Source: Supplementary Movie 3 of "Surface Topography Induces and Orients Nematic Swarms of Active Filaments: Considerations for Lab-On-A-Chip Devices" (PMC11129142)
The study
A cell-free gliding assay. Glass coverslips are etched with shallow parallel trenches (about 200 nm deep) and coated with the myosin motor fragment heavy meromyosin; with ATP, the motors propel actin filaments (F-actin) over the surface. Proteins are purified from rabbit skeletal muscle. The authors vary trench spacing, ATP and trench shape, and compare with simulations.

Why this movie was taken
It is one of a series varying trench spacing H (5–40 µm) at fixed filament surface density and ATP (0.1 mM in the matching figure; presumably the same here). This one has H = 40 µm, the widest. F-actin is labelled with Alexa Fluor Plus 647 phalloidin, shown in green; brighter means more actin. Single panel, 100× oil objective. Printed clock 00:00 to 00:15 over 16 frames, units not labelled (probably min:s). Scale bar 40 µm.

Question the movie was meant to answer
How are dense gliding filaments distributed and oriented on a surface with this trench spacing, and how does this change over time?

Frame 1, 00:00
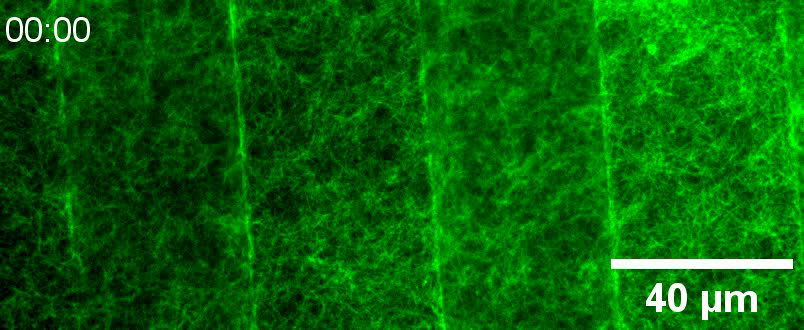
Heavy meromyosin, the two-headed motor fragment of muscle myosin, is fixed to the glass and, as it hydrolyses ATP, steps toward each actin filament's barbed end, so the filament glides with its pointed end leading. Phalloidin stabilises the filaments, so local changes in brightness should mainly reflect transport, attachment or loss rather than polymerisation. A free leading tip wanders as it finds new motors; a trench wall can deflect it, and the filament's stiffness favours running along the wall over bending sharply away. The experiment asks how far this steering, plus collisions between crowded filaments, organises actin when guiding edges are 40 µm apart.

Actin is already unevenly distributed: narrow, actin-rich tracks run along the topography about 40 µm apart, while filaments between them form a dense, crisscrossed mesh with only a few short oblique bundles. Edges thus seem to gather and align filaments locally, without ordering the interior. The tracks are uneven, the leftmost being broken. Neighbouring bands alternate somewhat in sharpness, so they may be trench floors and plateaus with the tracks at the walls between them, but that is a guess. The brighter right side could mean more filaments or uneven illumination. One frame cannot show gliding or filament polarity.

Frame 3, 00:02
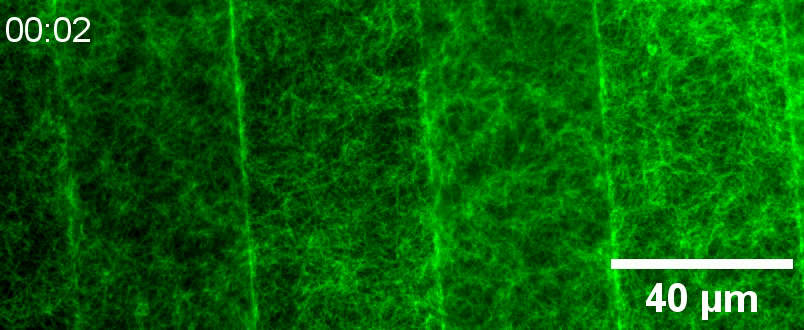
The filaments are being carried through the mesh faster than the pattern can last, while the actin-rich tracks along the trench edges stay put. Between the edges the strands rearrange from one frame to the next, and the oblique bundles, including the long one in the brightest band and those meeting the tracks at an angle, have dispersed. A small round clump there, probably a stuck aggregate, barely moves, so stage drift cannot explain this.

The tracks are probably maintained by traffic: walls keep deflecting arriving filaments, replacing those that leave, although exchange cannot be seen directly. Their content does vary. The leftmost track's compact segment has become more diffuse, and the dense patch on the rightmost one has spread and weakened. Collisions thus seem to align filaments only briefly, and edge alignment does not reach far into the 40 µm interior. Individual filaments cannot be followed at this frame spacing, so direction and speed remain unknown.

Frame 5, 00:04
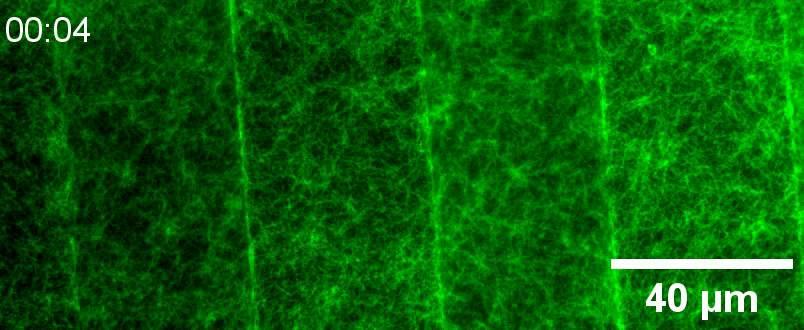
The edge tracks behave like lanes in constant traffic: they stay in place while the actin they carry changes from one stretch to the next. Along the track bordering the brightest band, a stretch in the lower half thinned and loosened into oblique strands, then partly refilled, though a gap remains higher up. The second track also lost signal low down and regained it. On the leftmost, a short, sharp segment now lies below the stretch that spread out. This supports exchange with the interior: some filaments probably leave when their leading tips veer off the wall, while others are steered in. Filaments sliding along the edge in clusters could produce the same gaps.

Between the edges, the mesh remains crisscrossed and mostly unaligned. One dense patch in the brightest band held its position for about one clock step while its fine strands changed, so crowding can briefly outlast a particular filament arrangement. No broader order has developed yet.

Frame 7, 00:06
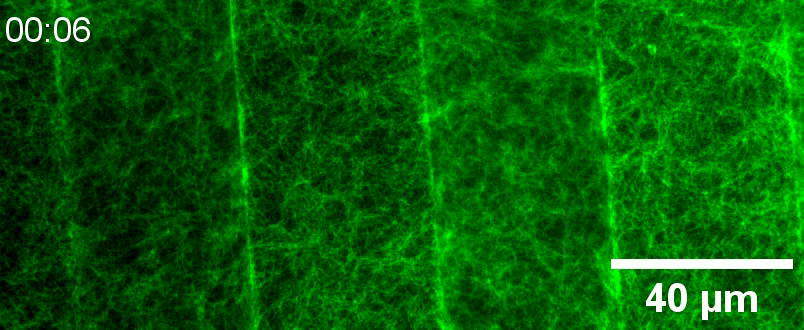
The edge tracks keep exchanging actin without filling evenly: some stretches gain while others empty. On the track bordering the brightest band, the earlier gap has largely refilled but the uppermost stretch has faded. The leftmost track is sharper near its top, while its short lower segment has dissolved into mesh. The second track has gained a compact dense spot.

One possible source of new track filaments is visible beside the rightmost track, where a dense patch seems to have shifted toward the edge and now merges with it through oblique strands. Capture by the wall could explain this, though a separate patch may have formed there. In the next band, a fuzzy bundle now meets its track almost at right angles. Stiff filaments are unlikely to leave a wall so sharply, so they are probably arriving or crossing.

Farther inside, strands reorganise around small, rounded, actin-poor gaps without a lasting common direction, so these local alignments still do not spread across the 40 µm bands.

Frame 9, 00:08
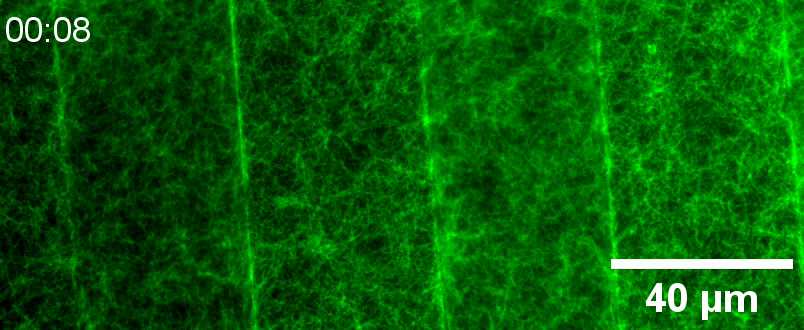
The walls still gather filaments, and the bundle that met the track bordering the brightest band nearly head-on now offers a clue to how. It bent and faded within one clock step and had mostly dispersed by the next, leaving a small patch beside the wall. Over the same interval, the track's faded upper stretch regained actin and became more continuous. That fits arriving filaments being turned along the wall, but some could have crossed it or scattered back into the mesh.

On the rightmost track, the dense patch has thinned while the edge below it has sharpened into a narrow line, perhaps because captured filaments spread along the wall. Gains are still local: the third track has lost actin near its top, and the second has lost its compact spot.

In the interior, small dense patches form, including one beside the nearly stationary clump, but the mesh takes on no common direction. Alignment thus remains confined to the edges.

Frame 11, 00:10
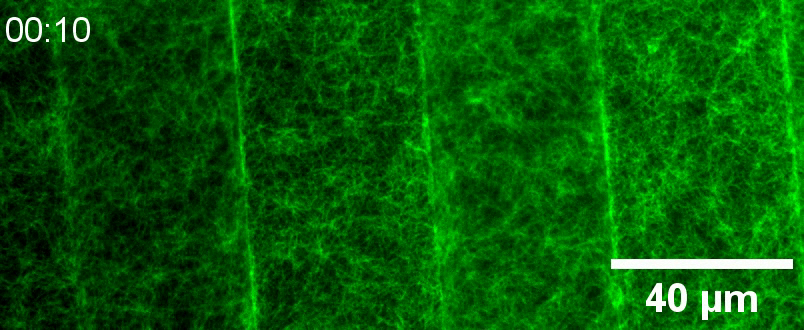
The trench walls keep their actin only as long as capture balances escape, and the balance now differs between and along tracks. The leftmost track is losing out: its compact segment first flared into oblique strands at its lower end, then loosened into a diffuse strip, as expected if leading tips veer off faster than newcomers are steered in. The third track recovered its faded top while its lower half frayed into mesh. The track bordering the brightest band is sharper through its middle and lower stretches, and the rightmost track has partly bridged a break where an oblique bundle had joined it. The second track stayed straight, but a stretch below its middle has thinned to a faint line while the parts above and below remain dense, so even the best-filled edge is emptying locally.

The interior mesh remains disordered; a patch in one band dispersed while another formed in the next. So far, the strands' preference for the wall's direction is strong on the tracks and almost gone about 3–5 µm away. That reach is far short of the 20 µm to mid-band, so filaments that leave a wall seem to lose its direction quickly among their neighbours.

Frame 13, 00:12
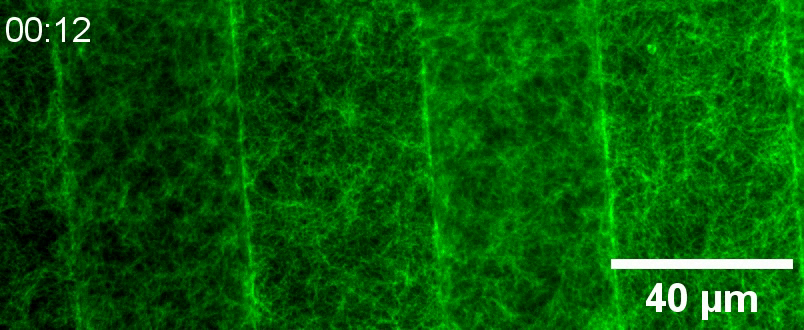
The walls can rebuild a track within a couple of clock steps, so a track that frays has not lost its ability to guide filaments. The leftmost track, which earlier seemed to be losing out, regained a short compact segment and then a more continuous line, so that loss was a fluctuation. The third track's frayed lower half has also narrowed into a sharp line, as expected if nearby filaments hit the wall and turned along it, though strays leaving the fringe would look similar.

Other stretches loosened meanwhile. The second track is thinner and spreads at its lower end; an oblique bundle briefly joined it midway, but whether it was arriving or leaving is unclear. The rightmost track broadened near its top, and a dense patch gathered against its inner side farther down.

Inside, a small star-shaped cluster between the second and third tracks held its place for a clock step, perhaps where filaments cross or snag. The mesh still shares no common direction.

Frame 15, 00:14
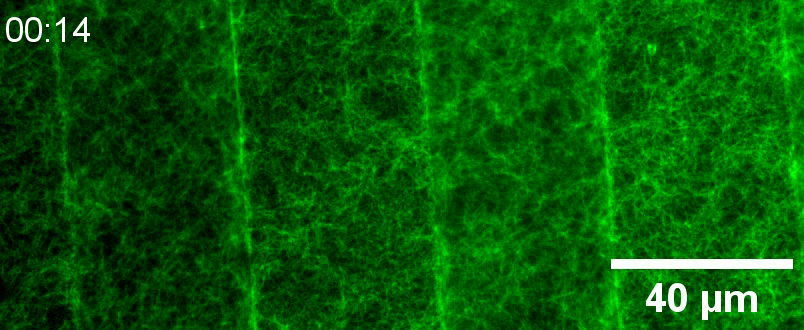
The wall at the rightmost track has probably just captured a cluster of filaments. The dense patch resting against its inner side thinned within one clock step as a short, compact segment brightened on the track beside it, and that segment was still there a step later. This fits stiff filaments being turned along the wall, although actin sliding in along the track could also have filled it.

Elsewhere, track filaments are scattering. The third track has lost its sharp line through the middle, just below where strands from the mesh now converge on it, while its lower stretch stays dense. The upper part of the track bordering the brightest band has spread into a diffuse strip. The second track has regained a firm line midway but now has a narrow gap lower down.

The star-shaped interior cluster dispersed within one step, so it was more likely a transient crossing of filaments than a lasting snag. The mesh still shows no shared direction, so the walls' influence remains local.

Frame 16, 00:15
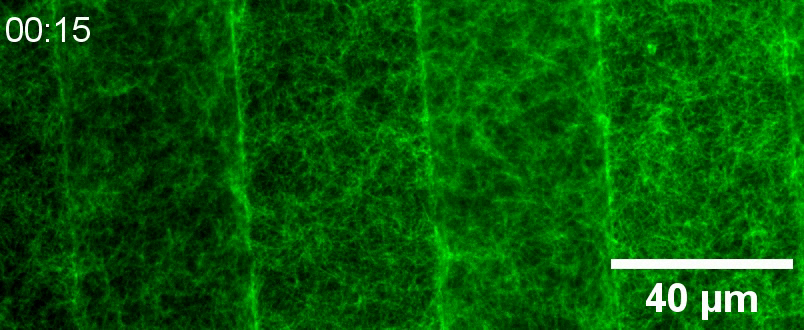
The walls keep capturing and losing actin without building toward wider order. The clearest view of that exchange is on the second track, where a bright bundle now lies about 2.5 µm off the wall line midway and rejoins it lower down at a shallow angle; a fainter bundle lay there one step earlier. Stiff filaments would meet or leave a wall in just this way, but their direction is unknown. The narrow gap farther down persists. The third track has regained a thin line through part of its middle, and lower down a dense node has formed where its actin bows off the line and a short bundle meets it from the side; filaments may be turning onto the wall there, or crossing it. Both excursions lie on the blurrier side of their track.

On the track bordering the brightest band, the diffuse top has drawn back into a short narrow line, while the lower end has loosened into mesh. The compact segment on the rightmost track has weakened, so any captured cluster stayed concentrated only briefly. Between the third track and the next, several short oblique bundles lie roughly parallel, probably a passing alignment from collisions. The clump stays put. Over the whole movie, the tracks persist through uneven turnover, and the 40 µm interiors remain largely disordered.

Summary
Surface-bound heavy meromyosin uses ATP to move actin filaments. Trench walls probably deflect their leading tips, and filament stiffness favours gliding along the wall; extra motor contacts where wall and floor meet could hold filaments there too. From 00:00, actin-rich tracks lie along edges about 40 µm apart, with a dense, crisscrossed mesh between them. By 00:02 the mesh has rearranged while the tracks hold position, so the edges probably keep recruiting filaments as others leave.

That balance stays uneven. The track bordering the brightest band has gaps at 00:04 and largely refills them by 00:08. The leftmost frays around 00:10 and is more continuous at 00:12, while the second thins below its middle around 00:10. At 00:14 a patch beside the rightmost track has thinned as a compact segment brightened on the wall, probably by capture; the segment weakens by 00:15. At 00:15 a bundle on the second track leaves the wall line by about 2.5 µm and rejoins it. Interior bundles and clusters mostly disperse within a step or two, so collisions align filaments only briefly. Phalloidin stabilises the filaments, making transport the likelier cause of these changes than polymerisation; a slow overall dimming of about 10% may be bleaching. Single filaments were not followed, so capture and escape remain inferences.

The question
The movie answers it partly. At 40 µm spacing, actin is concentrated and aligned in narrow tracks along the edges, and this alignment is nearly gone within about 3–5 µm. The wide interiors hold a dense mesh without a lasting common direction. Comparing 00:00, 00:04, 00:08, 00:12 and 00:15 shows that the tracks keep their places, their filled stretches change, and neither the tracks' actin nor the interior order builds up. Between the third track and the next, interior alignment was stronger at 00:00 than in the oblique bundles at 00:15, and was weak even then.

Companion movies supply the comparison. With edges about 20 µm apart, aligned actin fills every second strip, and its texture moves both ways along the strip at about 2.3 µm per clock unit. Here no such bands form and no speed or filament polarity could be resolved, though the movie covers only 15 clock units.

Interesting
Neighbouring bands alternate between crisp and blurred strands throughout, and wall alignment reaches somewhat farther on the blurred side of the tracks. Floors and plateaus may lie at different focal heights, or filaments may be held less closely to one surface. The sharpness contrast is clear, its cause uncertain. Focal stacks, surface profiling and filament speeds in each band would separate these.

Dense nodes and frayed stretches appear where oblique strands meet tracks, as on the third track at 00:15. Filaments moving in opposite directions along a wall may jam there, or incoming bundles may simply cross. My confidence is low. Sparse two-colour filaments imaged faster would show direction, and give capture and escape rates.

A small round clump in the brightest band stays fixed from 00:00 to 00:15 while the surrounding mesh changes. It may be an aggregate held by inactive motors that bind actin without releasing it. I am confident that it stays, but not why. In other assays, an actin-affinity spin or blocking with unlabelled actin raised the fraction of moving filaments, although the spin often slowed sliding (PMC6494787). Blocking actin is therefore the cleaner test: it should make such clumps rarer.

